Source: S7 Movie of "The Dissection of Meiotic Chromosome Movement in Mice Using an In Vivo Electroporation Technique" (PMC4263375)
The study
The authors inject plasmid DNA into the testes of live mice and electroporate it, so that spermatocytes (cells in meiosis) briefly express fluorescent proteins. About 24 h later they film the cells in culture medium to study chromosomes, telomeres, the microtubule organizing center (MTOC) and the cytoskeleton during meiotic prophase I.

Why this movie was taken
To see the MTOC and the DNA together in a living cell. It shows a wild-type spermatocyte in pachytene stage from a 17-day-old male, with no drug mentioned. Green is GFP-γ-tubulin, a marker of the MTOC/centrosome. Blue is Hoechst 33342, which stains DNA and labels pericentromeric heterochromatin most intensely. Single panel, DeltaVision fluorescence microscope, 100x objective, 33°C; stacks of 7-12 optical sections 1 µm apart, one time point every 30 s for about 10 min (20 frames). No clock or scale bar is visible in the frames supplied; the scale is not stated.

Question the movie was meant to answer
How do the MTOC and the chromosomes each behave over time in a living pachytene spermatocyte, and how do they relate to each other?

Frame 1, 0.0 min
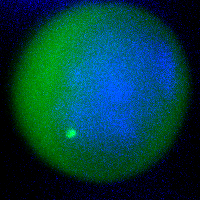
This spermatocyte is in pachytene, when homologous chromosomes are fully synapsed and crossovers mature. Work in mouse shows that telomeres are anchored in the nuclear envelope, where SUN1-KASH5 bridges couple them to dynein on cytoplasmic microtubules. Motors can thus pull on chromosome ends from outside the nucleus, and the chromosomes move along the envelope. Pericentromeric heterochromatin is a useful tracer because mouse centromeres lie close to one chromosome end. The movie asks whether the MTOC, which nucleates and organizes microtubules, travels with the chromosomes or holds its place while they move.

The cell is round, as expected for a spermatocyte freed from the tubule epithelium. GFP-γ-tubulin is concentrated in one compact focus, so the centrosomes are together, or too close to resolve, with no sign of separated spindle poles. The remaining GFP-γ-tubulin forms a diffuse pool, probably soluble and raised by overexpression. It is strongest where the cytoplasm is thickest, because the nucleus sits off-centre. The MTOC lies at the nuclear margin near one end of this thick side, not under its middle. Hoechst shows broad denser regions, one central and one near the far nuclear edge, probably clustered pericentromeric heterochromatin, though blur prevents distinguishing individual bivalents. One frame cannot reveal motion; these are the starting positions.

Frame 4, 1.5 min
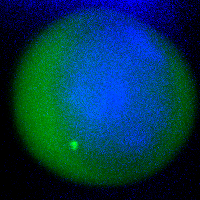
The chromosomes appear to be moving while the MTOC shifts much less, as expected if motors pull chromosome ends along the nuclear envelope. The dense Hoechst region at the nuclear edge opposite the MTOC, probably clustered pericentromeric heterochromatin, sweeps a substantial arc along that margin. Most of this happens between 0.5 and 1.0 min, and the region then stays near its new position, so the motion is uneven. The central mass stays roughly in place, which fits either nuclear rotation around it or independent movement of the peripheral cluster.

The MTOC remains one compact focus at the same nuclear flank. It holds nearly still for the first minute, then shifts modestly, partly with drift of the whole cell. The thick GFP-γ-tubulin-rich cytoplasm also moves around the nucleus in the same sense as the heterochromatin, so some rolling of the cell or repositioning of the nucleus probably contributes. The unequal displacements argue against a single rigid turn in the image plane, but tilt through depth remains possible, and dynein's role cannot be tested here.

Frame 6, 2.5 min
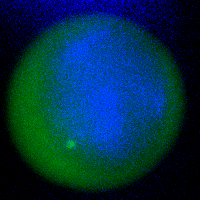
The chromosomes now appear to rotate together as a nuclear mass, while the MTOC keeps its post. The dense peripheral Hoechst region, probably clustered pericentromeric heterochromatin, sweeps roughly 50° around the nuclear margin toward the thick-cytoplasm side. A fainter patch elsewhere on the margin moves in the same sense by a similar angle, across both 30 s steps. The off-centre part of the central mass turns with them, so rotation of the nuclear contents now looks likelier than independent movement of one cluster.

The MTOC stays at the same nuclear flank and shifts little beyond the cell's own drift. Rolling of the whole cell in the image plane should have carried it along. The thick cytoplasm also creeps around the nucleus, so the nucleus is probably being repositioned too. A fixed MTOC would suit microtubule tracks along which dynein hauls telomeres, but that is inference. The MTOC focus loses nearly half its brightness in the last 30 s while the cytoplasmic pool barely fades, so the focus probably moved in depth rather than bleaching or losing γ-tubulin.

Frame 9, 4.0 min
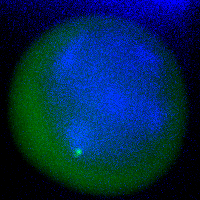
The chromosomes keep moving while the MTOC stays at the same nuclear flank, but the nuclear contents no longer look like one turning mass. Two dense peripheral Hoechst regions, probably pericentromeric clusters, move along the envelope in the same sense as before but unequally. The one opposite the thick cytoplasm seems to travel roughly 45° over 1.5 min, while the other barely turns until the last 30 s, so the gap between them narrows. A third dense region lies on the margin just beyond the MTOC at 3.0 min. By 3.5 min that place is empty, and one dense region lies beside the MTOC and another on the opposite flank. The third region may have swung roughly 35° back to the MTOC, against the shared sense, gone roughly 65° onward with it, or split; tilt is also possible, and 30 s sampling cannot decide.

My earlier reading of rotation as a unit therefore needs loosening: some shared turning probably combines with movement of individual chromosome groups, as expected if motors pull separately on different telomeres. The heterochromatin beside the MTOC may be only overlapping in projection, so it does not show attachment. The MTOC focus is bright again, as expected if it had briefly left the focal plane.

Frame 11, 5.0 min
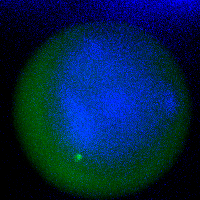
The chromosomes keep moving along the nuclear envelope past a nearly stationary MTOC, at unequal speeds. Assuming identities hold across 30 s gaps, the dense heterochromatin region at the thick-cytoplasm margin moves roughly 50° toward the MTOC flank over the minute and merges in projection with the region already there. The one opposite the thick cytoplasm jumps a similar angle by 4.5 min, then slows sharply, while the region on the flank opposite turns only slightly, all in the same sense. The central mass and the region beside the MTOC shift little.

Such mixed speeds fit partial nuclear turning plus separate pulls on chromosome groups. The merged region could be clusters meeting on the envelope, or just overlapping at different depths.

The MTOC's small shift is mostly whole-cell drift. The nearby heterochromatin pulls slightly away from it, which argues against tight attachment. An MTOC organizing the tracks without carrying the chromosomes would fit, but microtubules are not visible here.

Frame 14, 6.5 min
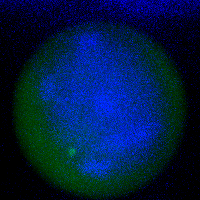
The chromosomes now turn more coherently past a nearly stationary MTOC. If identities hold across the 30 s gaps, the peripheral heterochromatin cluster on the flank opposite the thick cytoplasm sweeps roughly 90° along the nuclear margin, fastest between 5.5 and 6.0 min. Two other peripheral clusters follow in the same sense through smaller angles. Shared nuclear turning therefore probably dominates here, with unequal pulls superimposed.

The heterochromatin that had merged beside the MTOC separates by 5.5 min into an outer cluster and an inner one, so the merger was more likely overlap or a brief encounter than stable association. The outer cluster reaches the MTOC, overlaps it at 6.0 min, and lies clearly beyond it by 6.5 min. Passing without stopping argues against the MTOC capturing or carrying this cluster.

The MTOC itself shifts only slightly, against the chromosomes' direction and partly with cell drift. Its dimming again probably reflects focus. Dynein hauling telomeres along perinuclear microtubules would fit, but neither is labelled.

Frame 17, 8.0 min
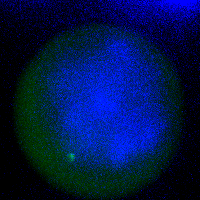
The chromosomes now move in different directions past an MTOC that still holds its flank, so shared turning no longer explains the motion on its own. Assuming identities hold, the heterochromatin cluster at the thick-cytoplasm margin creeps roughly 45° toward the MTOC side in the earlier sense, then shifts inward. The cluster that had just passed the MTOC continues beyond it and merges in projection with the neighbouring mass by 7.5 min. The cluster farthest from the MTOC barely moves until 7.5 min, then jumps about 30° the opposite way.

A rigid in-plane turn cannot send clusters both ways. Separate pulls on chromosome groups would, although tilt or sideways nuclear displacement may contribute; the nearly unmoved central mass argues against simple translation. The jump could also be a different cluster entering focus.

The MTOC shifts only slightly outward as the departing cluster leaves it, again suggesting no stable tether. Reversing motion would suit motors on differently oriented microtubule tracks, which remain unseen.

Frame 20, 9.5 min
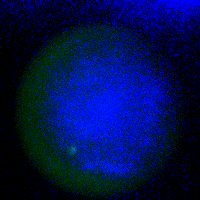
The chromosomes have mostly reversed direction, and the reversal first seen in the cluster farthest from the MTOC now involves other groups. Assuming identities hold, that heterochromatin cluster creeps on until 8.5 min, sweeps roughly 50° along the nuclear margin by 9.0 min, then nearly stops. The merged mass beyond the MTOC splits by 8.5 min. Heterochromatin from its far side then swings back toward the MTOC as an elongated band, also fastest between 8.5 and 9.0 min, though which parts of the mass form the band is unclear.

This shared burst makes my earlier suggestion that the backward jump was a different cluster entering focus less likely. The nucleus probably moves as well: in the same burst the GFP-rich cytoplasm thins at the cell edge opposite its thick side and spreads back over margin it had left earlier. The cluster beside the thick cytoplasm only shifts inward, so separate pulls or tilt remain likely. Elsewhere, pachytene spermatocyte nuclei wiggle rather than turn steadily one way (PMC6096571), which fits a reversal.

The MTOC shifts slightly inward during the burst, far less than the chromosomes. Its focus dims sharply at 9.0 min and largely recovers by 9.5 min, so it may also move in depth. Reversal past a nearly fixed MTOC would suit competing motor pulls on differently oriented tracks better than hauling toward one pole, but motors and microtubules are unlabelled.

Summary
In mouse pachytene spermatocytes, telomeres anchored in the nuclear envelope are coupled through SUN1-KASH5 to dynein on cytoplasmic microtubules, so forces outside the nucleus can move chromosomes inside it. Here the chromosomes moved throughout, in bursts and pauses, while the MTOC stayed a single compact focus on one nuclear flank. Dense heterochromatin first swept around the nuclear margin (0.5-1.0 min), and the nuclear contents then turned largely together (to 2.5 min). From 2.5 to 5.0 min clusters moved mostly in the same sense at different speeds, with a possible exception near the MTOC at 3.0-3.5 min. Turning became more coherent by 6.5 min, when one cluster passed the MTOC without stopping. By 8.0 min clusters moved in opposite senses, and between 8.5 and 9.0 min most reversed. Shared nuclear turning plus separate pulls on chromosome groups probably explains this best. Cytoplasmic GFP-γ-tubulin fades steadily to about a third, as bleaching would do. The focus also dips briefly at 2.5, 6.0-6.5 and 9.0 min and recovers, which points to movement in depth; the MTOC need not have lost γ-tubulin.

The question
The movie answers this partly. It shows clearly that the two behave differently: the MTOC's direction from the cell centre stays within about 20°, and much of its displacement follows whole-cell drift, while single heterochromatin clusters turn by up to about 90° in 1.5 min. The chromosomes therefore do not carry the MTOC around with them. Its brief dips at 6.0-6.5 and 9.0 min fall in the fastest bursts, so small MTOC movements in depth, or tilt, are not excluded. Their relationship is less clear. Heterochromatin lying beside the MTOC at 5.0 min has separated by 6.5 min, one cluster having overlapped the MTOC at 6.0 min and moved beyond it, which argues against stable attachment. Blur, projection and 30 s sampling leave cluster identities and whole-nucleus rotation uncertain. Microtubules, telomeres and dynein are unlabelled, so the mechanism is untested here. In a companion recording of one nocodazole-treated cell, Hoechst-dense regions nearly hold their places for 3 min, whereas an untreated cell's shift in a burst, which supports a need for microtubules.

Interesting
1. Chromosome groups reverse direction, several within one burst (8.5-9.0 min). Pachytene spermatocyte nuclei are known to wiggle (PMC6096571); motors on differently oriented tracks, or changes in their balance, could do this. I am moderately sure of the reversal, less of its cause. Label telomeres and microtubules, image volumes every few seconds, then inhibit dynein or depolymerize microtubules.

2. The thick cytoplasm shifts roughly 70° around the cell by 7.0 min, in the chromosomes' sense, then spreads back as they reverse, while the MTOC barely follows. The nucleus may be repositioned against an MTOC held by cortical microtubules or actin. I am fairly sure of the shift, but tilt or cell rolling could mimic part of it. Mark the plasma membrane and nuclear envelope, then disrupt each filament system.

3. A central heterochromatin mass stays nearly still while peripheral clusters move. It could sit on the envelope near a rotation axis, be less strongly pulled, or be stacked chromatin seen in projection. I am unsure which. Mark centromeres and the envelope and track both in three dimensions, checking whether the still clusters lie at the axis.

